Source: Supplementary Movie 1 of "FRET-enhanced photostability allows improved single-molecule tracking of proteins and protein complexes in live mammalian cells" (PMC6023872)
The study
The authors place an acceptor dye, JF646, close to a photo-convertible or photo-activatable donor fluorophore, so that energy can pass from donor to dye (FRET), and test what this does to the donor's light emission, first on purified proteins and then in mouse embryonic stem cells.

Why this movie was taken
It is the donor-only condition, for comparison with a companion movie of mEos3.2 with JF646. There are no cells: purified mEos3.2 protein (made in E. coli as a HaloTag fusion, here without dye) is fixed sparsely to a poly-L-lysine-coated coverslip and imaged by TIRF. Signal is red emission (about 587 nm) of photo-converted mEos3.2 excited at 561 nm, in grey; conversion is by one 405 nm pulse in the first frame. Single panel, 500 frames of 500 ms, about 250 s. No scale bar or clock. Whether the quencher Trolox was present is not stated for this file.

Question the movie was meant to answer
How does the fluorescence of individual mEos3.2 molecules without acceptor dye behave over time after photo-conversion?

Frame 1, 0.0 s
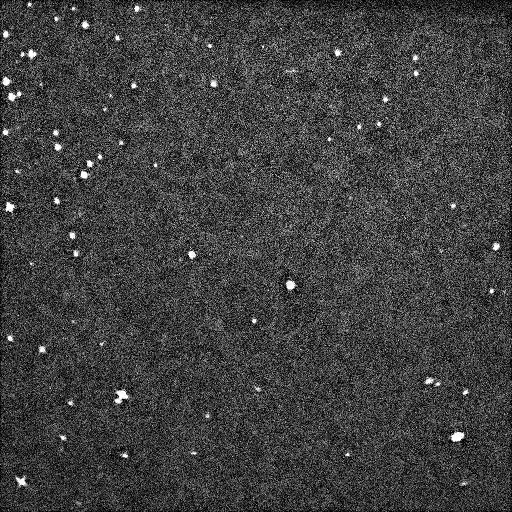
Each spot is probably one or a few mEos3.2 proteins, stuck by charge to poly-L-lysine and lit by the thin TIRF field. mEos3.2 is a β-barrel around a chromophore made from its own His-Tyr-Gly residues. It matures green; from other work, violet light can cleave the backbone beside the histidine, extending the conjugated system and permanently shifting emission to red. Under 561 nm light the red form should cycle between ground and excited states, occasionally falling into dark states (triplet, radical or altered chromophore forms) from which it may return, until photochemical damage bleaches it for good. The HaloTag carries no JF646 here, so the excited chromophore has no acceptor to drain its energy. The experiment thus asks how long the donor emits and how often it blinks on its own.

At the 405 nm pulse, a sparse population is already red and emitting: about sixty-five separate spots on a dim background, denser along one side. Green, unconverted molecules would be invisible in this channel. Brightness varies widely; the faint spots fit single molecules, perhaps on for only part of the exposure, while the largest are probably several molecules or aggregates. One lobed spot is really two emitters side by side, but a stretched outline alone is weak evidence, because spots near the field's lower edges share it. One frame cannot settle this; single-step loss would support single molecules.

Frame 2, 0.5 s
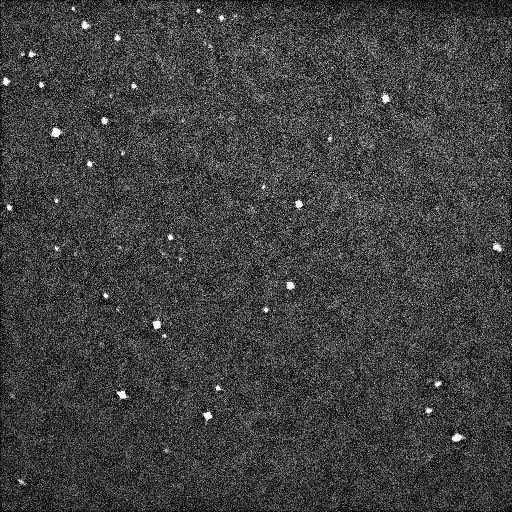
The red mEos3.2 molecules are switching off and on independently within a single exposure. About two-thirds of the spots, some of them bright, have vanished between frames while neighbours persist, and the visible population falls from about sixty-five to roughly forty-five. Loss this fast fits chromophores entering dark states or bleaching under 561 nm light; one missing frame cannot separate the two.

Emission is also gained: about twenty spots, several bright, appear where nothing was visible before. These are probably proteins converted by the pulse that sat in a dark state during the first exposure and have now returned, though late conversion or protein newly binding from solution is possible. A few persisting spots brighten, as expected if a molecule was on for only part of the first exposure. The lobed spot shrinks without vanishing as the smaller of its two emitters dims, supporting more than one molecule there. With no JF646 present, this switching must be the donor's own or set by its surroundings.

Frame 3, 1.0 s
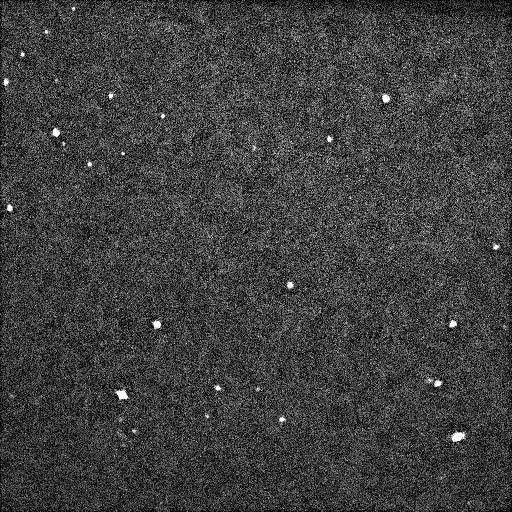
The red mEos3.2 pool is still turning over fast, with more molecules going dark than coming on: about twenty-five spots disappear and about twelve appear, leaving roughly thirty. Several bright spots are lost completely within one exposure, while neighbours stay bright. Abrupt, independent loss supports single chromophores jumping to a dark or bleached state, rather than illumination failing across the field.

At least three spots that were faint in the last frame are now brighter in place, probably molecules that switched on partway through that exposure. Conversely, one bright spot falls to a faint remnant, as if it went off early in this exposure, or was a cluster losing emitters. Nearly all the new spots are at sites not lit before. They come after the 405 nm pulse and are probably first returns from dark states, with late conversion or binding still possible. The largest spots persist and one enlarges, consistent with several emitters switching separately.

Bleaching probably contributes to the net loss, but only lasting absence would show how much.

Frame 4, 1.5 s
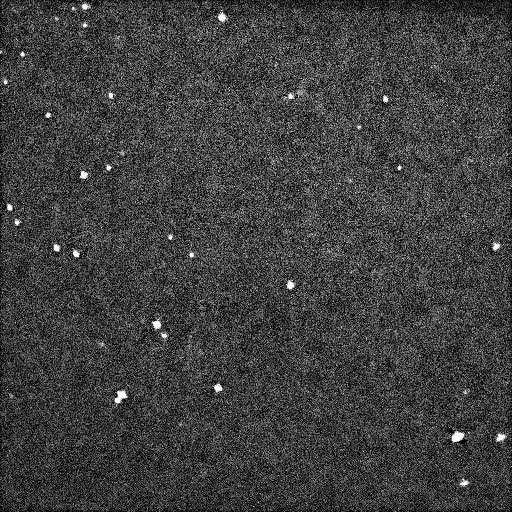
The red mEos3.2 population has swung back toward emission: about twenty-five spots appear and about seventeen disappear, so the visible number rises from about thirty to nearly forty. The declines in the previous two intervals therefore were not steady bleaching.

Much of this rise is blinking in place. More than half of the spots that appear, nine of them bright, are at sites lit at 0.0 or 0.5 s and dark at 1.0 s. In so sparse a field, chance overlap would give almost none, so these are fixed proteins, or small groups, coming back from dark states lasting about half a second to one second. The remaining newcomers could be molecules recovering for the first time, late conversions or fresh binding.

Meanwhile some bright spots vanish outright, and about a dozen persist, two or three dimmer, as if those went off mid-exposure. The lobed spot regains its second emitter, where it was at 0.0 s, supporting its reading as a small group of molecules. Without JF646, donor emission is already intermittent on the half-second scale.

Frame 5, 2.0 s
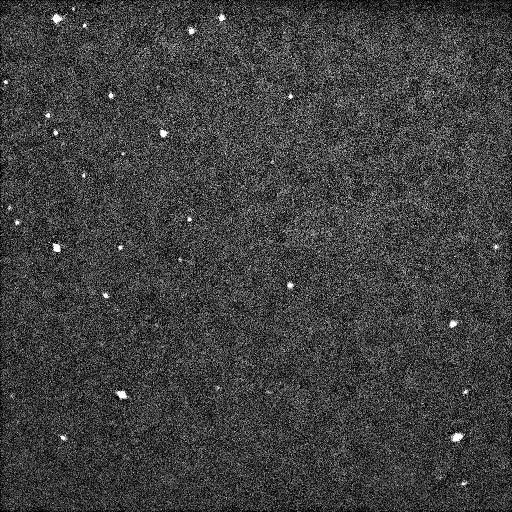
Red mEos3.2 molecules keep exchanging between emitting and non-emitting states, with losses ahead again: about eighteen spots disappear, about eleven appear, and the visible number slips from nearly forty to just over thirty. A change this small says little about bleaching.

About twenty sites stay lit, more than over the previous interval, but many change output. Four fall to much weaker signals, as if a single chromophore switched off early in this exposure, or a group lost emitters; absence in the next frame would favour the first. Conversely, one weak spot becomes among the brightest, probably because its molecule switched on late in the last exposure. Others hold steady or brighten, so dimming is local rather than a drop in excitation.

The lobed spot loses the emitter beside it while its main body persists. Most of the bright newcomers, dark at 1.5 s, are at sites lit earlier; two of them were bright at 1.0 s. These are fixed molecules blinking in place, while the others may be first returns, late conversions or binding.

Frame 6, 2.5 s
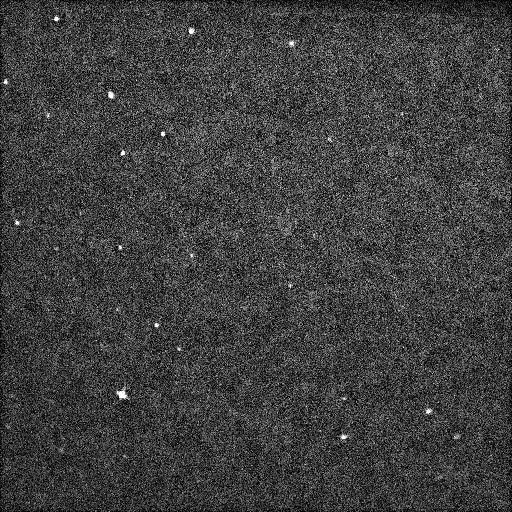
The red mEos3.2 molecules lose more emitters than they regain: about nineteen spots vanish, about ten appear, and the visible number falls from just over thirty to about twenty-four. This is below the low of about thirty at 1.0 s, but with swings this large it could reflect bleaching or another excursion in blinking.

Only about thirteen sites stay lit. Five of the bright ones drop sharply, three to faint traces, as expected if a chromophore switched off early in this exposure or a group lost members. Other sites hold steady and two brighten, so excitation has not failed. Nearly all of the faintest spots at 2.0 s are now absent, which favours single molecules caught on for only part of an exposure over clusters still holding an emitter.

Three fairly bright spots appear where 2.0 s showed none. One of them is at a site last lit at 0.5 s, so it is most likely a fixed molecule returning after about one and a half seconds of darkness. The lobed spot stays bright but changes outline, as if different members were emitting.

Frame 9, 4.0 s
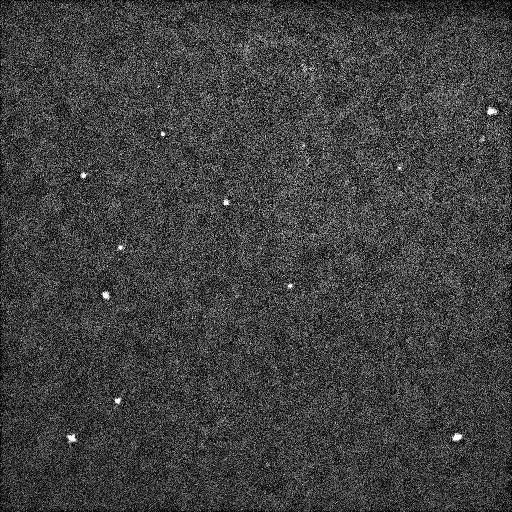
Red mEos3.2 molecules are still blinking in place: at least four sites emit at 2.5 s, show no clear signal at 3.0 s and emit again at 3.5 s. Such repeats favour chromophores returning from dark states over new protein binding, although a close neighbour could mimic any one of them. One site comes back much brighter than before, which could mean a fuller on-time or a second emitter.

The visible number goes from about twenty-four to under twenty, up to about thirty, then down to about fourteen, the lowest so far. Nearly half of the spots that switch on at 3.5 s are at sites lit earlier. Such a rebound shows that many missing molecules were not bleached, so the new low does not measure permanent loss. Only four or five sites lit at 2.5 s are lit now.

The lobed spot's main emitter collapses to a faint remnant by 3.0 s and is dark now, while the second emitter beside it, seen at 0.0 and 1.5 s, shines alone. This still fits a cluster, but probably one of few emitters, since many independent ones would rarely switch off together.

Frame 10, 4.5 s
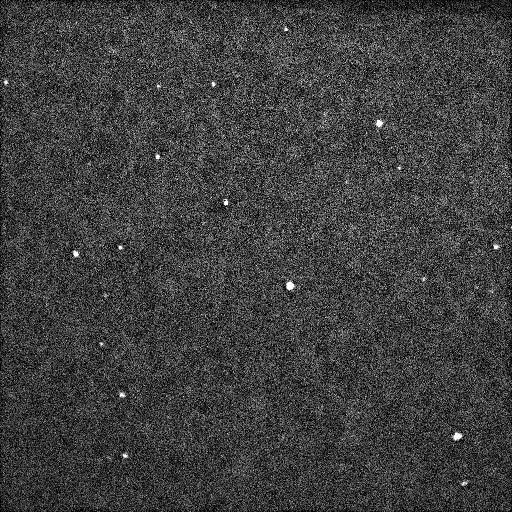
Red mEos3.2 molecules return to emission faster than they leave it over this interval: about sixteen spots appear and eight vanish, so the visible number climbs from about fourteen to twenty-two or so. Most of the clear newcomers are at sites that emitted earlier, so much of the 4.0 s low was dark-state occupancy. Yet the recovery stays below the earlier ones (nearly forty at 1.5 s, about thirty at 3.5 s), which hints at bleaching or slower dark states beneath the blinking.

Six or seven sites stay lit, and their output changes independently. One modest emitter becomes the brightest in the field, as expected if its chromophore switched on late in the last exposure or a second emitter joined it. A bright one drops to a faint trace, probably having switched off early in this exposure.

At the lobed spot, the emitter that shone at 4.0 s goes off and its neighbour comes on just beside it. Both positions were lit together at 0.0 s, so these are two fixed emitters alternating, not a protein that moved.

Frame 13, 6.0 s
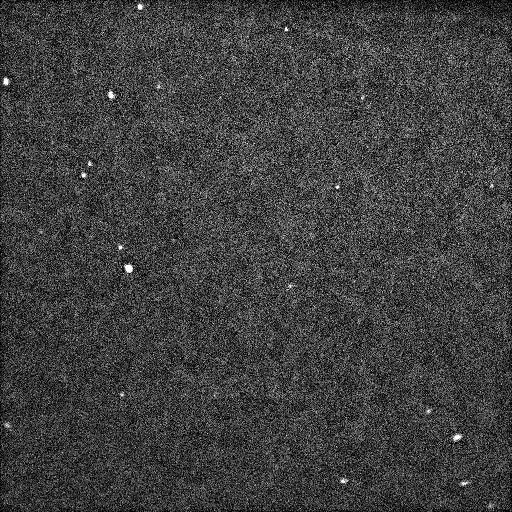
Red mEos3.2 molecules are roughly balancing losses with returns: the visible number stays between about sixteen and twenty-two throughout, although only about eight sites lit at 4.5 s are lit at 6.0 s. More than half of the spots that switch on are at sites that emitted before, so this exchange is largely blinking in place. Bleaching, if present, is hidden by it.

Two sites emit, go dark or nearly dark for one exposure, then emit again, adding to the evidence for dark-state recovery. In the close pair at the lobed spot, one emitter goes off while its neighbour shines for two exposures, then the first returns as the neighbour disappears, again as two fixed molecules blinking independently.

On-times differ widely. One molecule is faint at 5.0 s, bright at 5.5 s and gone at 6.0 s, as expected of a burst starting late in an exposure, while six or seven sites emit in every frame. The brightest site at 4.5 s collapses by 5.0 s yet stays faint to 6.0 s, so an early switch-off alone cannot explain it; probably a weaker emitter remains, or one flickering briefly within each exposure.

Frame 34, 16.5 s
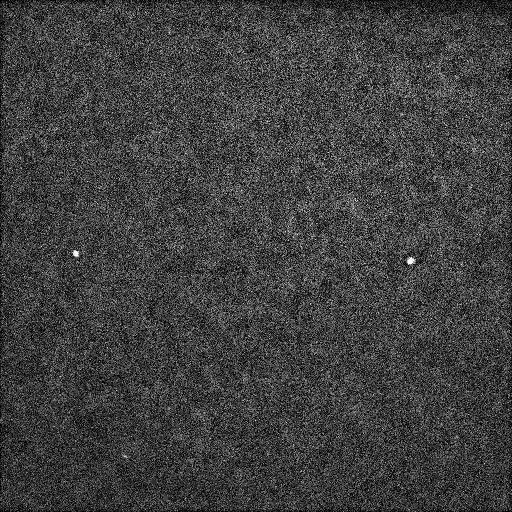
The red mEos3.2 pool is now clearly running down. The visible number goes from about twenty at 6.0 s to about fifteen at 8.0 s, about six at 13.0 s and three at 16.5 s, with none of the earlier large rebounds. No site lit at 6.0 s is lit now. Bleaching probably drives most of this, strengthening the hint at 4.5 s, although long dark states could contribute. Excitation has not failed, because two of the remaining emitters are still bright.

Blinking continues among the survivors. An emitter at the field's edge, on since 0.0 s, shines at 8.0 s, is absent at 9.5 and 11.0 s, then shines at 13.0 and 15.0 s. Of the two bright molecules now, one was also on at 13.0 s but not at 15.0 s, and its site has emitted on and off since 0.0 s. The other first appears at 15.0 s and stays on in every exposure since, as if recovering from a long dark state, though late binding is possible. The faint third coincides with a site lit at 0.0 and 7.5 s, so it too has probably returned.

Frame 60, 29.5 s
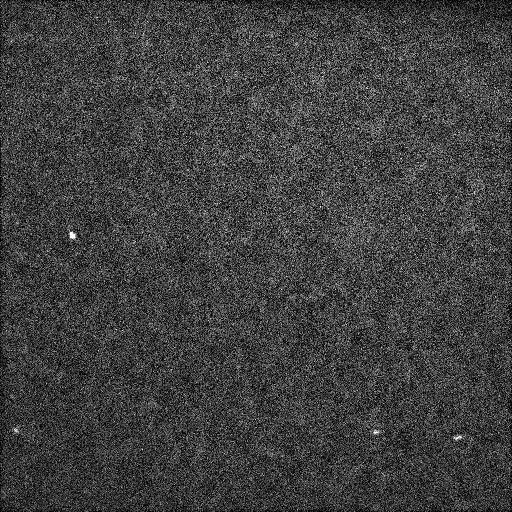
The red mEos3.2 pool has stopped its fast decline and now emits at a low, fluctuating level: from three at 16.5 s, the visible number averages about six, ranging from one to ten, and is four at 29.5 s. The low at 16.5 s was thus partly a downswing, and the earlier fall probably mixed bleaching with molecules entering long dark states.

Neither bright molecule from 16.5 s is lit two seconds later, and about four in five bursts last no more than two exposures. Yet about half the bursts come from sites that have emitted before, far more than chance overlap would give. One bright site at 18.5 s is dark at 21.0 and 23.0 s, then bright at 25.0 s, and the faint emitter near the field's edge now coincides with one at 25.0 s that was absent at 27.5 s.

Two of the four emitters at 29.5 s reach back further. The brightest was lit at 0.0 s and shows nothing in between, and another is the largest spot of the early frames, dark since 16.5 s. These repeats favour dark-state recovery after seconds to tens of seconds. First-time emitters could equally be slow returners, green molecules converted late, or newly bound protein.

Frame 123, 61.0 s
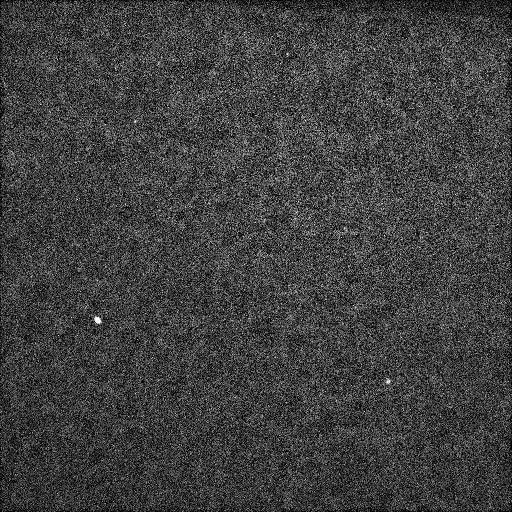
Emission from the red mEos3.2 pool has thinned to isolated bursts, without ending. The visible number is about six at 35.0 s, two or three at 40.0 and 45.0 s, none clearly at 50.5 s, and one to three at 56.0 and 61.0 s, and it averages about three over the interval, so the low plateau noted at 29.5 s did not hold. Bleaching is the likeliest main cause, with some molecules in long dark states.

The brighter molecule at 61.0 s looks as intense as ordinary strong emitters at 35.0 s, although the display clips the brightest spots. Loss therefore comes mainly from fewer chromophores emitting at a time, not from failing excitation.

About a third of the clear bursts occur where a spot emitted before, many times more than chance overlap. One of the bright emitters at 35.0 s is the lobed spot of the first seconds, which flashes again near 43 and 47 s, and the largest early spot flickers on until 37.5 s. Fixed proteins or clusters are thus still recovering from dark states. The bursts at new sites could be slower returners, late conversion or fresh binding.

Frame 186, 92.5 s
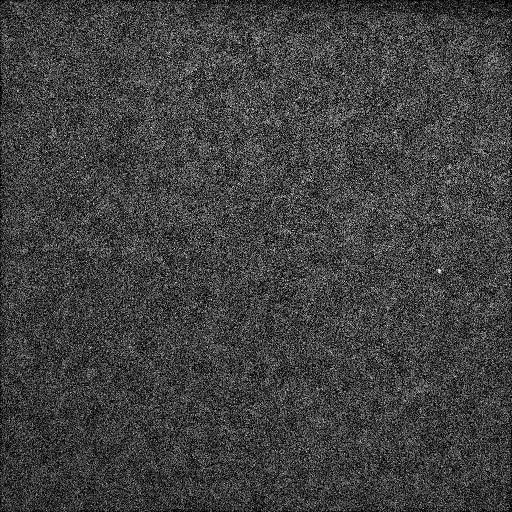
The red mEos3.2 pool has settled into a sparse tail of brief, isolated bursts: none is visible at 66.0 s, and one to three emitters, some very faint, appear in each later sample, with one at 92.5 s. The average, nearly three per exposure, is about the same as since 40 s, so the decline has largely flattened.

If bleaching alone acted on a fixed emitting pool, the tail should keep thinning. A slow supply probably offsets loss, and part of it is visible: nearly a third of the clear bursts are at sites that have emitted before, against about one in eighty expected by chance. The bright molecule at 87.0 s is one, at a site that blinked between 0.0 and 16.5 s. These are probably molecules leaving long dark states. The other bursts, at new sites, could be slower returners, occasional conversion of green protein, fresh binding or fluorescent contaminants.

On-times still vary. Most bursts last one exposure, but the bright molecule at 77.0 s emits without a gap from 76.5 to 81.0 s. The weaker ones fit on-times shorter than one exposure, though a dimmer emitter is possible.

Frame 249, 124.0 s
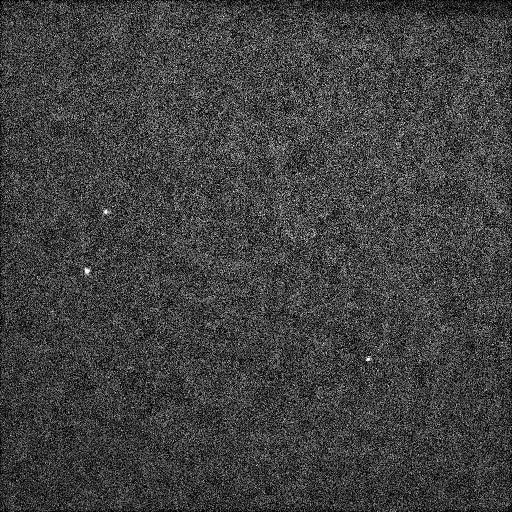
The red mEos3.2 pool is still feeding a sparse tail of bursts, with little further thinning: one to three emitters are visible in each sample from 92.5 to 124.0 s, and the average is about two per exposure. Persistence two minutes after the pulse strengthens the idea that a slow supply offsets bleaching. About a quarter of the clear bursts come from sites that emitted before, so dark-state return is one source. Long dark states, late conversion of green protein or binding could supply the rest.

One molecule shows that a late emitter can be steady. It switches on at 112.5 s, holds roughly constant output in every exposure to 119.0 s, about seven seconds, then disappears between one exposure and the next. Its weaker last signal fits a switch-off partway through that exposure. A single abrupt loss after steady emission is what one bleaching or dark-going chromophore should give. Most other bursts last one exposure, so long-lived activity remains the exception. The brightest molecule at 124.0 s shows that excitation has not failed.

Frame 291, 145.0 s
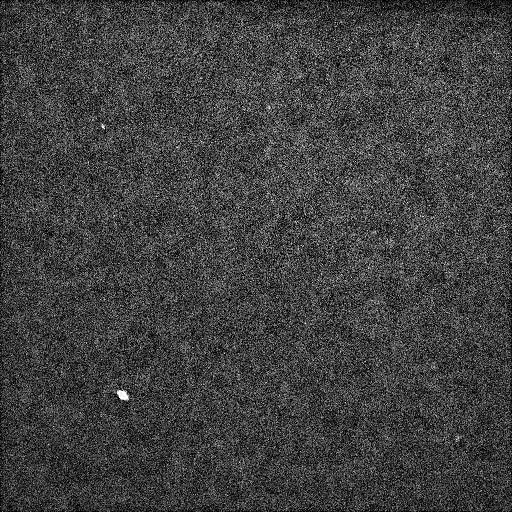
The red mEos3.2 pool is still fed by reactivation, and two sources lit at the very start now return. The site near the field's edge, bright at 131.0 s, dark at 134.5 and 138.0 s, lit again at 141.5 s and weak at 145.0 s, is the largest spot of the first seconds. It was also active around 30 to 37 s and briefly near 110 s. The strongest emitter at 145.0 s, large and elongated, is the main body of the lobed spot: it has the same position and nearly the same outline as in the first frames, and was last active near 47 s apart from one flash at 104.5 s. These are fixed clusters whose members recover after tens of seconds of darkness, not protein newly bound there. A second, much fainter site is lit at both 138.0 and 141.5 s.

Activity also rises somewhat, to about three emitters per exposure from about two, with seven, several faint, at 141.5 s. Counts this small make the rise uncertain, but they speak against steady depletion. More than two-thirds of the clear bursts are at new sites, so slower return, late conversion and binding remain possible there.

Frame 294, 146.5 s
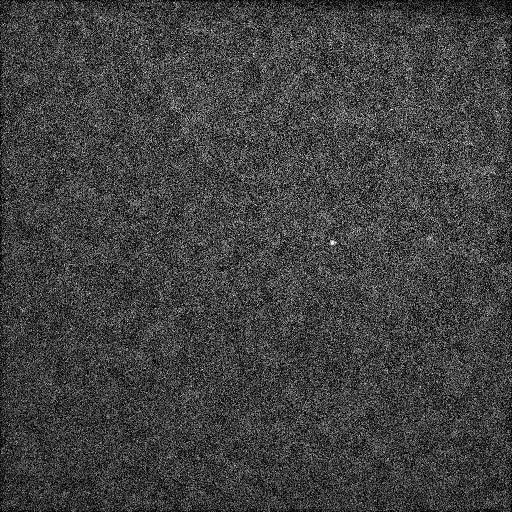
A red mEos3.2 emitter blinks in place: one site is faint at 145.5 s, shows nothing at 146.0 s, then emits brightly at exactly the same position at 146.5 s. Such close overlap in so sparse a field favours a fixed protein returning from a dark state of roughly half a second or less over chance binding nearby. Together with the gaps of seconds to tens of seconds at other sites, this suggests that dark states of quite different lifetimes operate even in the late tail. In the related mEos2, short- and long-lived blinked states are known to coexist (PMC5486010).

The returned lobed spot shrinks by 145.5 s and is dark at 146.0 s. Because this site has emitted at the same place since 0.0 s, a few fixed emitters switching off in turn is more likely than an aggregate detaching, although one very bright source going off partway through an exposure could look similar.

The other spots lit at 145.0 s vanish within one exposure, and a small new one shines only at 146.0 s. The visible number falls from about four to one or two, so the recent rise was probably fluctuation.

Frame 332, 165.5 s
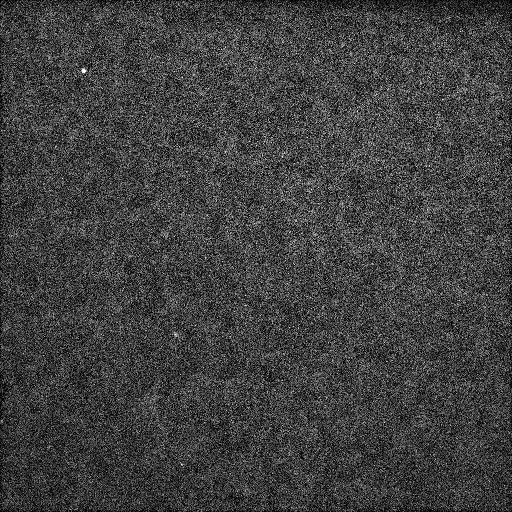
The red mEos3.2 pool is still in its slow, fluctuating tail. The visible number goes from one or two at 146.5 s to three, one, one or two very faint, none at 159.0 s, about five at 162.5 s and two or three now. The return after that empty field shows that activatable or newly arriving emitters are not exhausted, and no net decline stands out.

One site is bright at 149.5 s, bright again at 153.0 s, and dark at 156.0 s. It emits from 149.0 to 154.0 s with a single dark exposure at 151.0 s, then lights once more from 159.5 to 160.5 s, and it was already active around 130 s. A fixed source blinking with gaps from half a second to several seconds explains all of this; bleaching or detachment at 154 s is excluded, because it came back. Its output varies between exposures, so a second emitter or fast switching within each exposure is possible.

The spots now lit were dark at 162.5 s, and those lit then are not visible now, so most bursts remain shorter than about three seconds. The brightest still emits strongly. At its new site, dark-state return, late conversion and binding remain unresolved.

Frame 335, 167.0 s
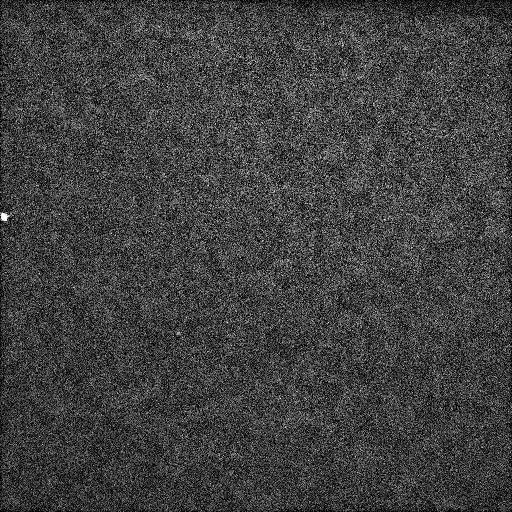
Red mEos3.2 molecules are emitting in short bursts, and some of these are returns. The brightest molecule at 165.5 s holds its output at 166.0 s, weakens at 166.5 s and is gone at 167.0 s, as expected if one chromophore switched off early in the 166.5 s exposure. Another, faint at 166.0 s, brightens at 166.5 s and disappears; it had flickered at the same place from 161.5 to 165.0 s. A third shines only at 166.5 s within this interval, but it was among the brightest spots at 164.5 s and went dark at 165.5 s. For these two, the earlier loss was dark-state entry, not bleaching; for the first the two cannot be separated.

The visible number goes from two or three to two, up to about eight with several very faint, then two, so chance timing still dominates. One weak emitter is missing at 166.0 s and a signal returns beside or on its site at 166.5 and 167.0 s. The slight offset leaves blinking, a close neighbour or a loosely held protein possible.

A strong emitter switches on at the field's edge by 166.5 s and is larger at 167.0 s, either because it was on for a fuller exposure or because it is a small cluster gaining an emitter.

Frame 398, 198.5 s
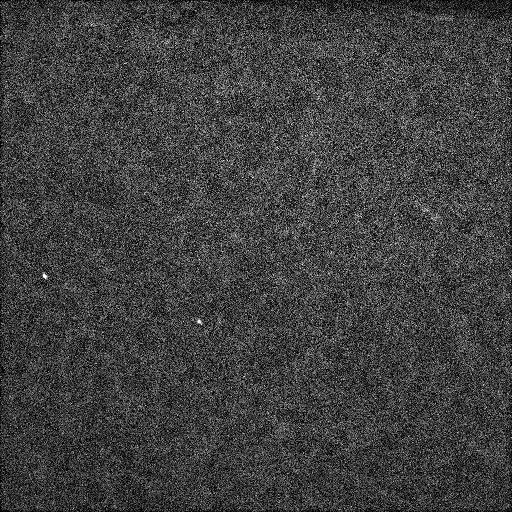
The red mEos3.2 pool is still supplying sparse bursts more than three minutes after the pulse, and its molecules show very different on-times. The one bright at 172.0 s and weaker at 177.5 s was on in every exposure from 171.0 to 178.0 s, over seven seconds, then ended apart from one weak flash at 179.0 s. A much fainter one, seen at 177.5 and 183.0 s, instead flickers on and off at the same place between those times. The large, very bright source in the 177.5 s sample is a one-second burst, lit only at 177.5 and 178.0 s; a bright single molecule or a small group could produce it.

The visible number goes from two to three, four, four faint ones, none at 188.0 s, none or one very faint at 193.0 s, then two. One of the faint ones at 183.0 s is at the lobed spot, dark since 145.5 s and now weakly active for about three seconds. The near-empty stretch is thus not exhaustion.

The edge emitter lasts only to 168.0 s. More than a quarter of the clear bursts come from sites that have emitted before. Both emitters at 198.5 s are at newly lit sites, so dark-state return, late conversion and binding remain unresolved there.

